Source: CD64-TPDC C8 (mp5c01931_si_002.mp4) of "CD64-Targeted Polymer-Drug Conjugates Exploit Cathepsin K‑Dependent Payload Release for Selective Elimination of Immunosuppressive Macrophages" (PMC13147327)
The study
The authors make synthetic HPMA polymers carrying a peptide (cp33) that binds the receptor CD64, plus a toxin on a protease-cleavable linker, and test them on human macrophages grown from blood monocytes and polarised to M1-like or M2-like states.

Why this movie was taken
It is part of the time-lapse test of cell death in M2-like macrophages. Cells are in medium with 1 nM C8 (cp33 and the toxin DM1 on a Gly-Phe-Leu-Gly linker); a companion movie shows C9, the same without cp33. Apotracker Green marks apoptotic cells and propidium iodide marks dead cells (presumably shown green and red). Single merged panel, 4× objective, images every 6 h; the printed clock (h:min:s) runs from 0:00:00 to 66:00:11. Scale bar 1000 µm. Unlabelled cells have no marker of their own.

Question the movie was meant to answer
Does the number of apoptotic or dead cells change over time with C8, and if so, when?

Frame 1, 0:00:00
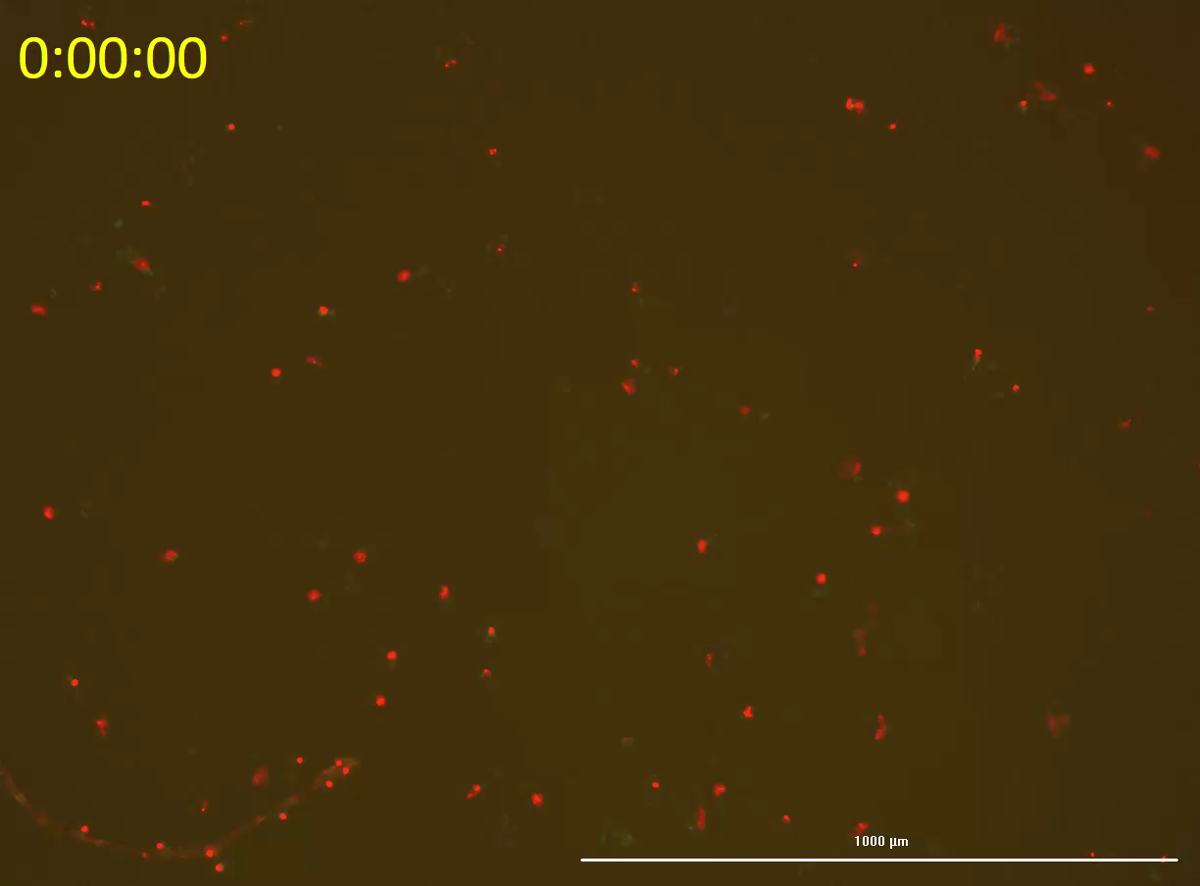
The system is a culture of human monocyte-derived macrophages, polarised to an M2-like state and largely non-dividing. CD64 is their high-affinity IgG receptor, though M2-like cells carry less of it than M1-like ones; singly bound IgG is internalised and recycled, whereas cross-linked receptor delivers its cargo for degradation, presumably in lysosomes (PMC5618314). C8 is designed to use that second route: cp33 binds CD64, the polymer is taken up, lysosomal proteases such as cathepsin B cut the Gly-Phe-Leu-Gly linker, and DM1 is freed to block microtubule assembly. In cells that rarely enter mitosis, any killing would probably come from disrupted transport and cell shape, and so be slow. Apotracker reports phosphatidylserine exposed on apoptotic cells; propidium iodide reaches nucleic acid only after the membrane fails.

At time zero, several dozen cells, scattered over about 2 mm, already hold propidium iodide, while Apotracker is faint and sparse. Binding, uptake and cleavage take time, so these deaths probably predate C8 action, arising from culture or handling. Many dead cells show compact, nucleus-sized signal; others are dim and ragged, perhaps older corpses or cells out of focus. Several lie along a curved strand, probably a fibre that traps them. Living macrophages are unlabelled, so this frame sets a baseline count of dead cells, not the fraction of the population that is dead.

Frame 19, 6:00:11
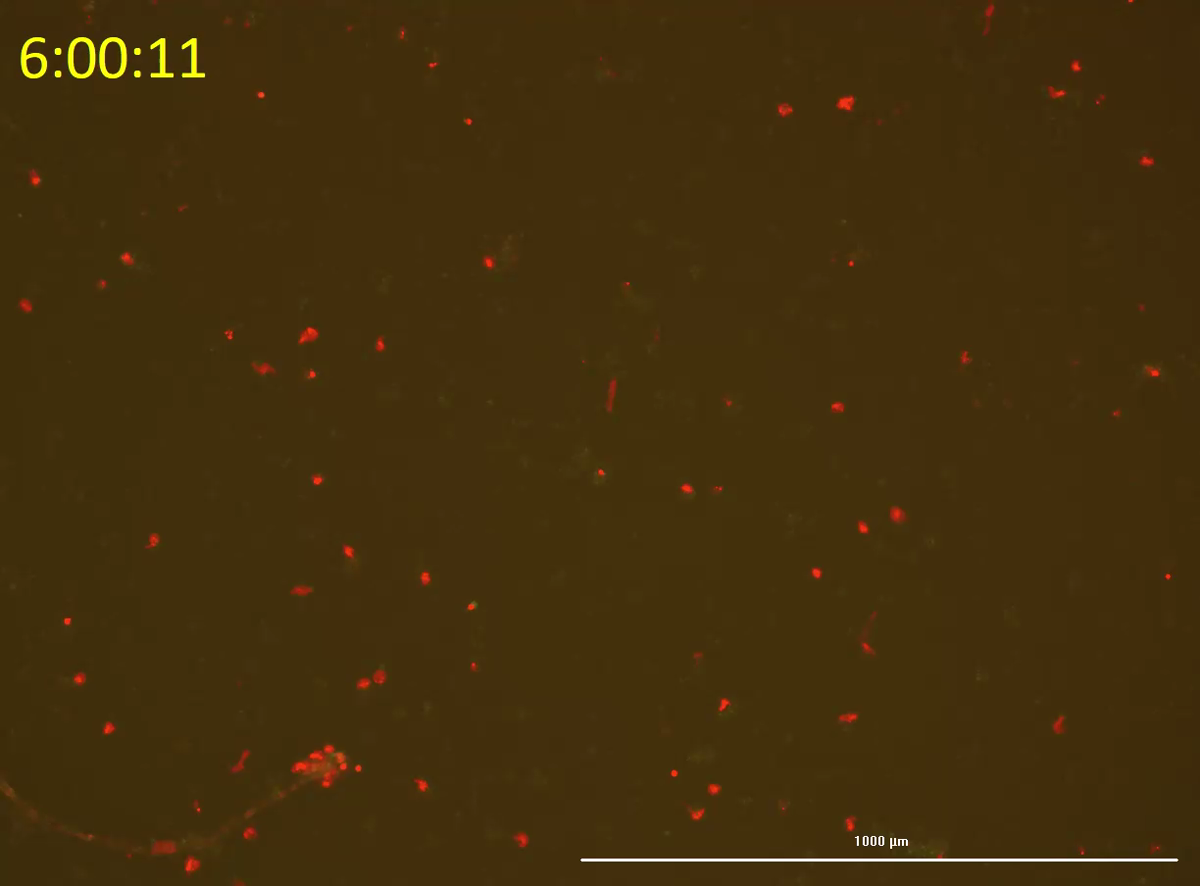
Six hours in, the culture shows no clear wave of killing. The number of cells holding propidium iodide is roughly unchanged away from the fibre, and Apotracker remains faint, with only slightly more pale patches, too weak to count as an apoptotic rise. This fits a drug that must still be internalised, cleaved and released, though it cannot show how far those steps have gone.

The dead cells are being rearranged. About ten now cluster at the fibre's free end, while several that lay along it at time zero are gone from those positions. Living, unlabelled macrophages probably gathered some of them, since macrophages collect on foreign material and engulf corpses; new deaths within the cluster or passive drift could also contribute. Elsewhere, a few propidium iodide signals have become elongated, perhaps corpses stretched or carried by crawling macrophages. With six hours between images, individual cells cannot be matched securely, so new deaths could be offset by clearance.

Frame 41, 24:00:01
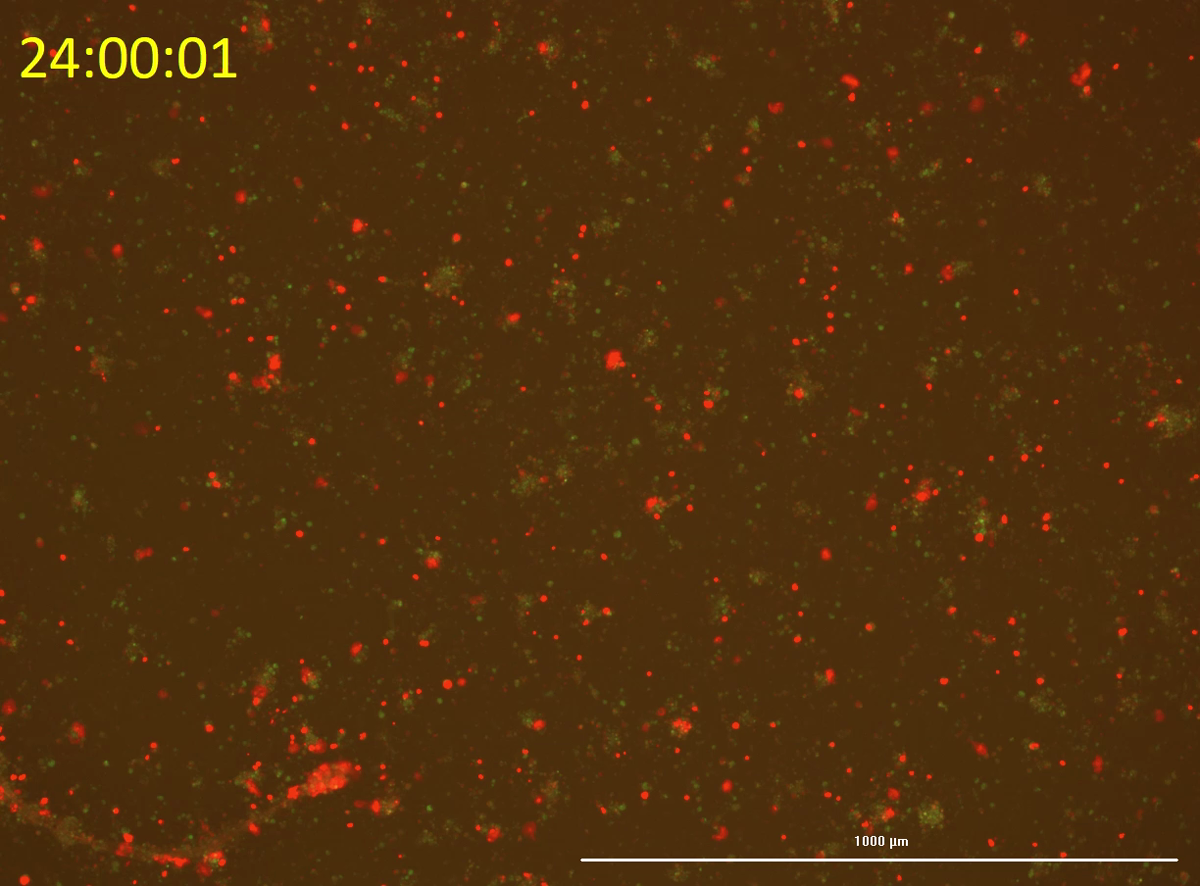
The culture has moved from a quiet lag into progressive cell death. By 12 h, Apotracker marks many faint, granular, cell-sized patches, while propidium iodide-positive objects rise by only about 70% from 6 h; membrane failure then accelerates through 18 h, and by 24 h these objects number more than four times the 6 h level, with increases across the field. Many of them are small and round, as expected of condensed nuclei, though some may be nuclear fragments, so they do not equal a count of dead cells. Fine Apotracker-positive particles, already scattered between the patches at 18 h and more abundant at 24 h, are probably apoptotic bodies or shed membrane.

This population-level order suggests apoptosis followed by secondary membrane rupture when corpses outpace clearance. Some granular patches could instead be living macrophages holding engulfed fragments or dye: in the companion movie, presumably C9, much fainter Apotracker granularity also develops by 24 h without any rise in propidium iodide. The delay fits uptake, linker cleavage and DM1 release, but none of these steps is visible. Propidium iodide has also spread along the fibre and its terminal cluster, through local death or trapping. The brighter background may exaggerate faint signals, but not the many new discrete ones.

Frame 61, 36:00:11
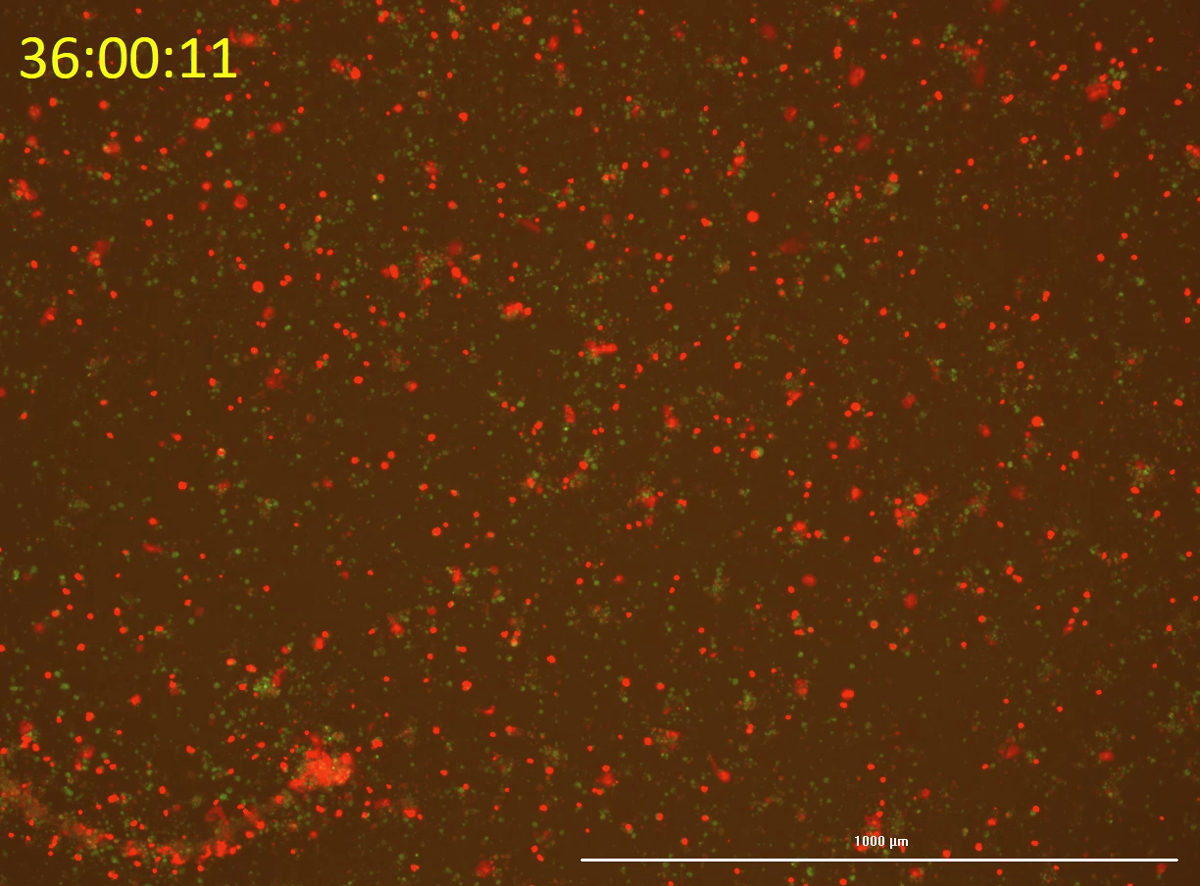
Death is still spreading through the culture rather than levelling off. Between 24 and 30 h, bright Apotracker-positive particles and propidium iodide-positive objects both increase by roughly a third. By 36 h, membrane failure pulls ahead: propidium iodide-positive objects rise by another two-fifths or so, to nearly twice the 24 h number, while Apotracker gains much less. The population is therefore starting to tip from early apoptosis toward secondary rupture, although cells still appear to be entering apoptosis.

Several granular, cell-sized Apotracker patches now look like looser groups of particles, which suggests that dying cells are disintegrating into apoptotic bodies. The accumulating debris suggests that clearance is falling behind, probably because the macrophages that would engulf it are dying too. New deaths appear throughout the field, with no advancing front, which fits cells responding independently to a shared exposure. Around the fibre, dead cells also become denser, but no faster than elsewhere, so nothing here points to extra killing or trapping at the fibre. Living cells remain invisible, so the surviving fraction is unknown.

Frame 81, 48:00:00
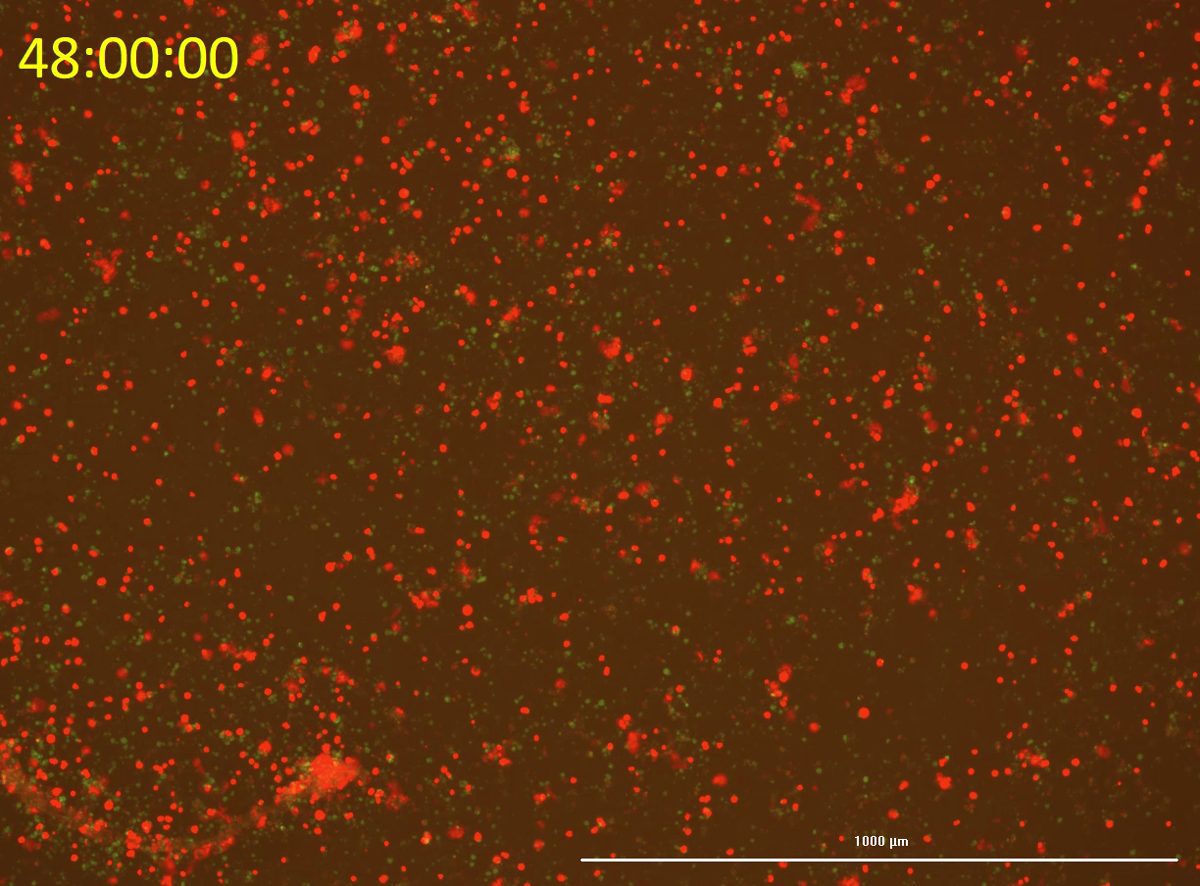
Dying macrophages are shifting toward late-stage death, with membrane failure still advancing while the Apotracker signal no longer climbs with it. Propidium iodide-positive objects increase steeply by 42 h, the largest rise of any interval so far, and again by 48 h, to about 60% more than at 36 h; many are compact and round. Apotracker-positive particles are about as numerous at 42 and 48 h as at 36 h and hardly dimmer, but by 48 h somewhat fewer of them are held in granular, cell-sized groups. Probably more cells are now crossing from apoptosis into secondary rupture than are newly exposing phosphatidylserine, while older corpses break up. Stronger propidium iodide signal could also mask Apotracker in the merged image, so this does not prove that new apoptosis has slowed.

Dead cells also crowd more densely around the fibre, though only slightly faster than in the rest of the field, while its terminal cluster persists. The continued build-up supports failing clearance, although loose corpses and fragments may also drift into view, so the increase is not an exact death rate.

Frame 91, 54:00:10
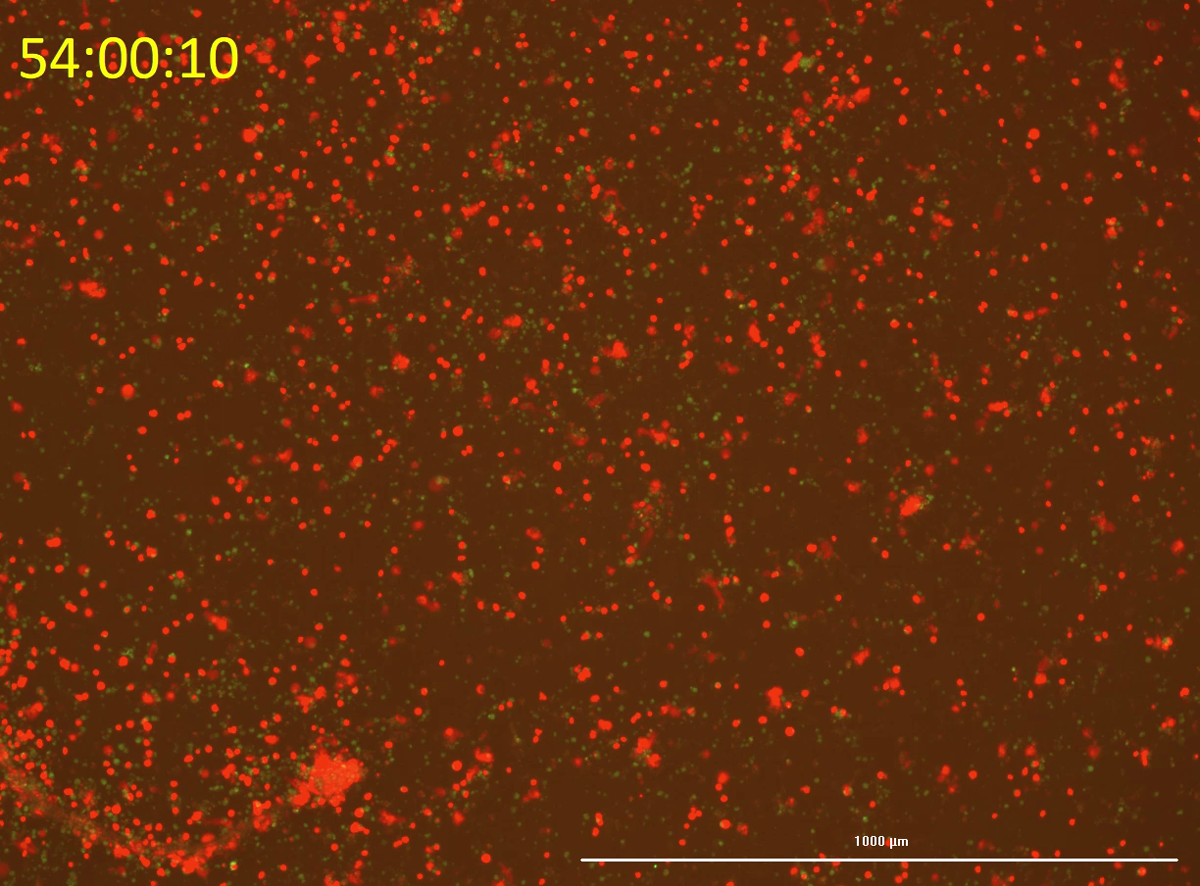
Death is still progressing, but this interval adds to late-stage corpses more than it reveals a new wave of apoptosis. Propidium iodide-positive objects increase by only about 6%, whereas the area they cover grows more, because many look slightly larger and some touch. Apotracker-positive particles hold nearly steady, both around the fibre and elsewhere, with no fresh set of granular, cell-sized patches. Persisting particles alongside slower membrane failure suggest that apoptotic bodies outlast the cells that shed them, so Apotracker now reports debris at least as much as cells entering apoptosis. The stronger propidium iodide signal could hide some of it.

The fibre's terminal cluster and a few large aggregates stay in place, whereas many single dead cells occupy new positions, as in earlier intervals. Those singles have probably detached and drift with the medium, as would be expected if DM1 had disrupted the microtubules that help macrophages stay spread. Any surviving macrophages could also be moving them. Slower accumulation may mean that fewer susceptible cells remain, but unlabelled survivors cannot be counted.

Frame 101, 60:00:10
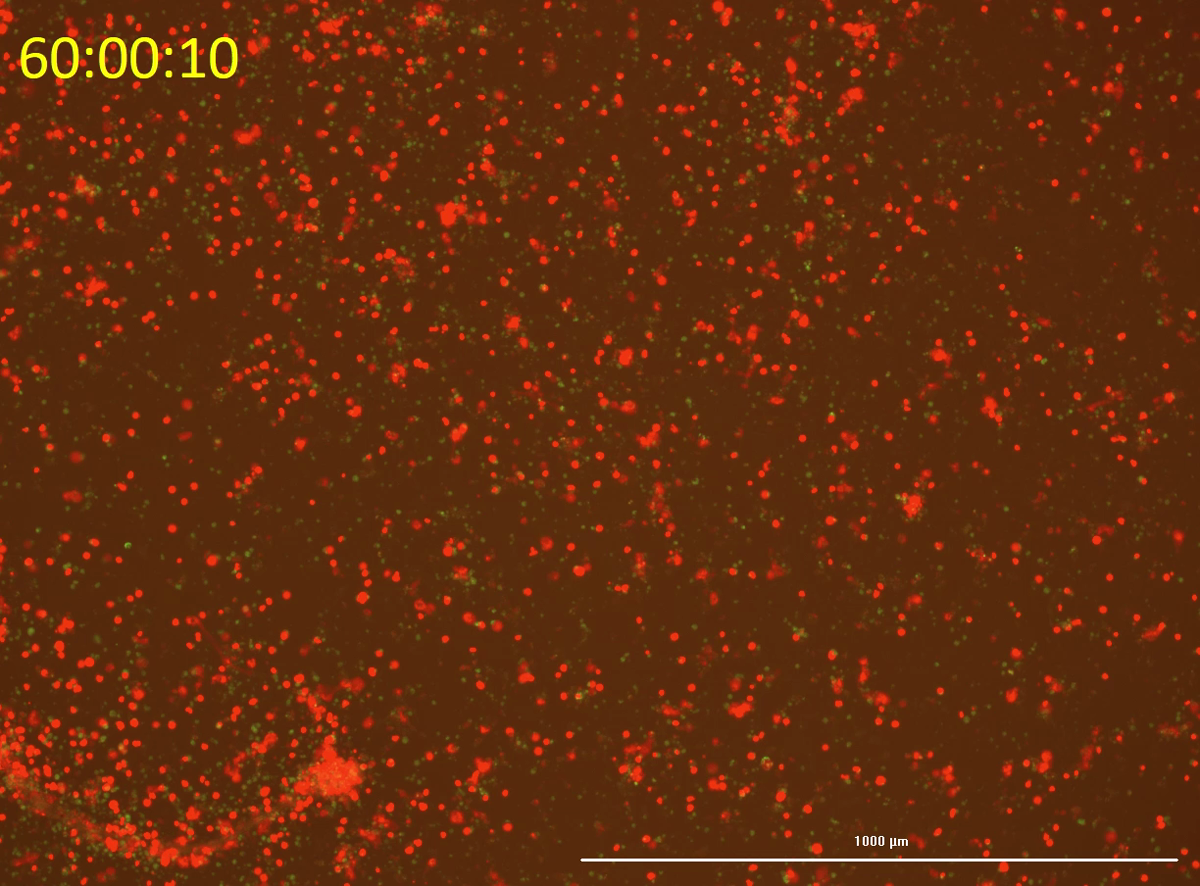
Cell death is approaching a plateau but has not clearly reached it. Propidium iodide-positive objects rise by a further 7% or so, about as much as in the previous interval, while Apotracker-positive particles begin to decline and fewer are grouped in granular, cell-sized patches. Most cells able to respond to the exposure have probably already died, leaving late corpses and apoptotic bodies that gradually disperse, lose signal or are hidden by propidium iodide. Slow accumulation could also arise if continuing deaths are nearly balanced by corpses breaking up, losing stainable DNA or drifting away. Because survivors are unlabelled, it does not show that most macrophages are dead.

The corpses are still being redistributed. Many single dead cells again occupy new positions, while the fibre's terminal cluster stays anchored. A short stub of dead cells on the cluster's flank now continues into a loose chain, reaching a ragged group that already lay nearby at 54 h. Drifting corpses probably lodge there, perhaps helped by DNA released from ruptured cells, so this need not mean local killing. Gathering by surviving macrophages remains possible, but nothing here requires it.

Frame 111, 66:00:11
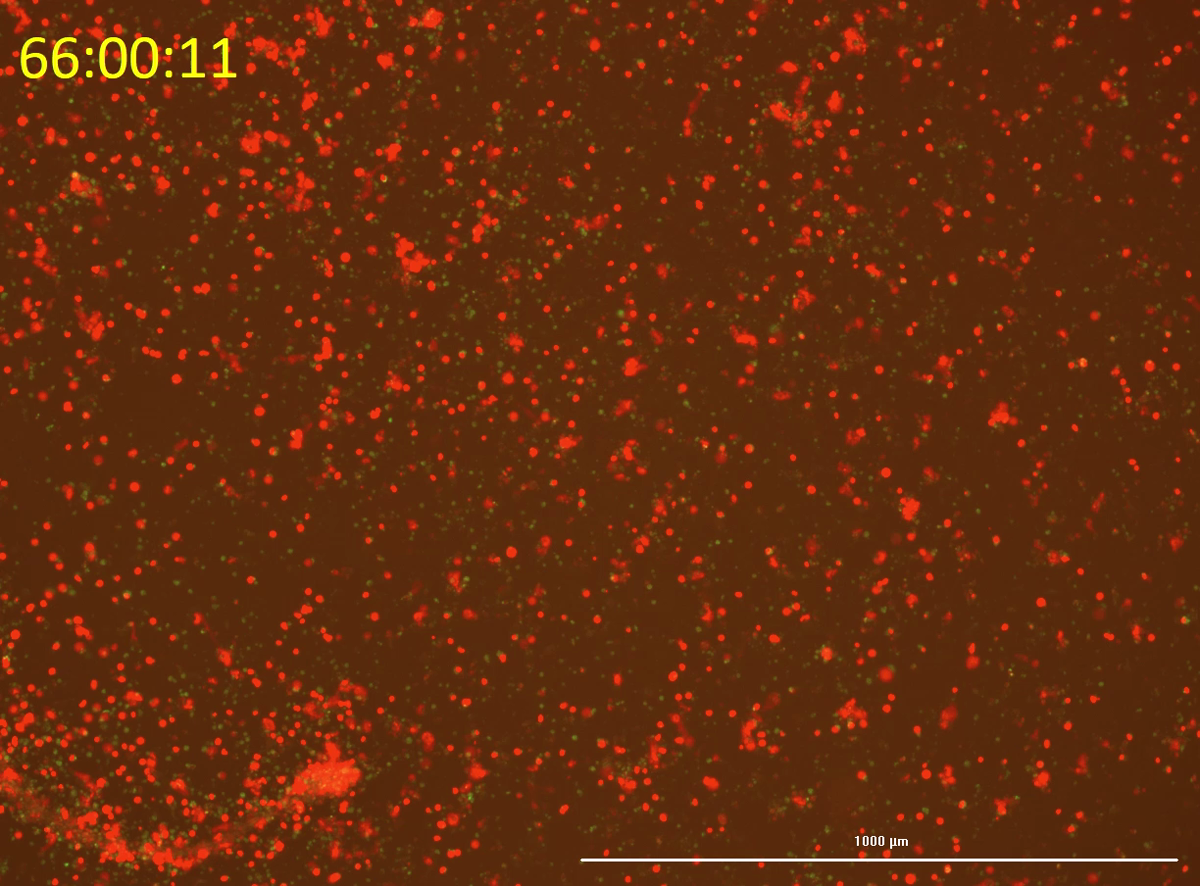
The culture now reaches a late-death plateau. Propidium iodide-positive objects are about as numerous as at 60 h, the first flat interval since death took hold. Apotracker still marks scattered particles in nearly the same number, but cell-sized groups of them are fewer again, so corpses are still coming apart with no sign of a new apoptotic wave. Most susceptible macrophages have probably already died, though balanced death and corpse loss would look the same.

The corpses remain loosely held. Single dead cells again change position, and some aggregates shift while others stay put, which suggests uneven attachment and passive drift. The loose chain beside the fibre's terminal cluster has come apart, whereas the short stub on the cluster itself remains, so only the corpses packed against the cluster are firmly held.

Over the whole movie, apoptosis becomes evident by about 12 h, membrane failure rises steeply from 18 to 48 h, and accumulation slows to 60 h before flattening. That delay fits intracellular DM1 release. In the companion movie, presumably C9, propidium iodide-positive objects stay near their starting number throughout, so the killing probably depends on cp33, although CD64 binding itself is not seen.

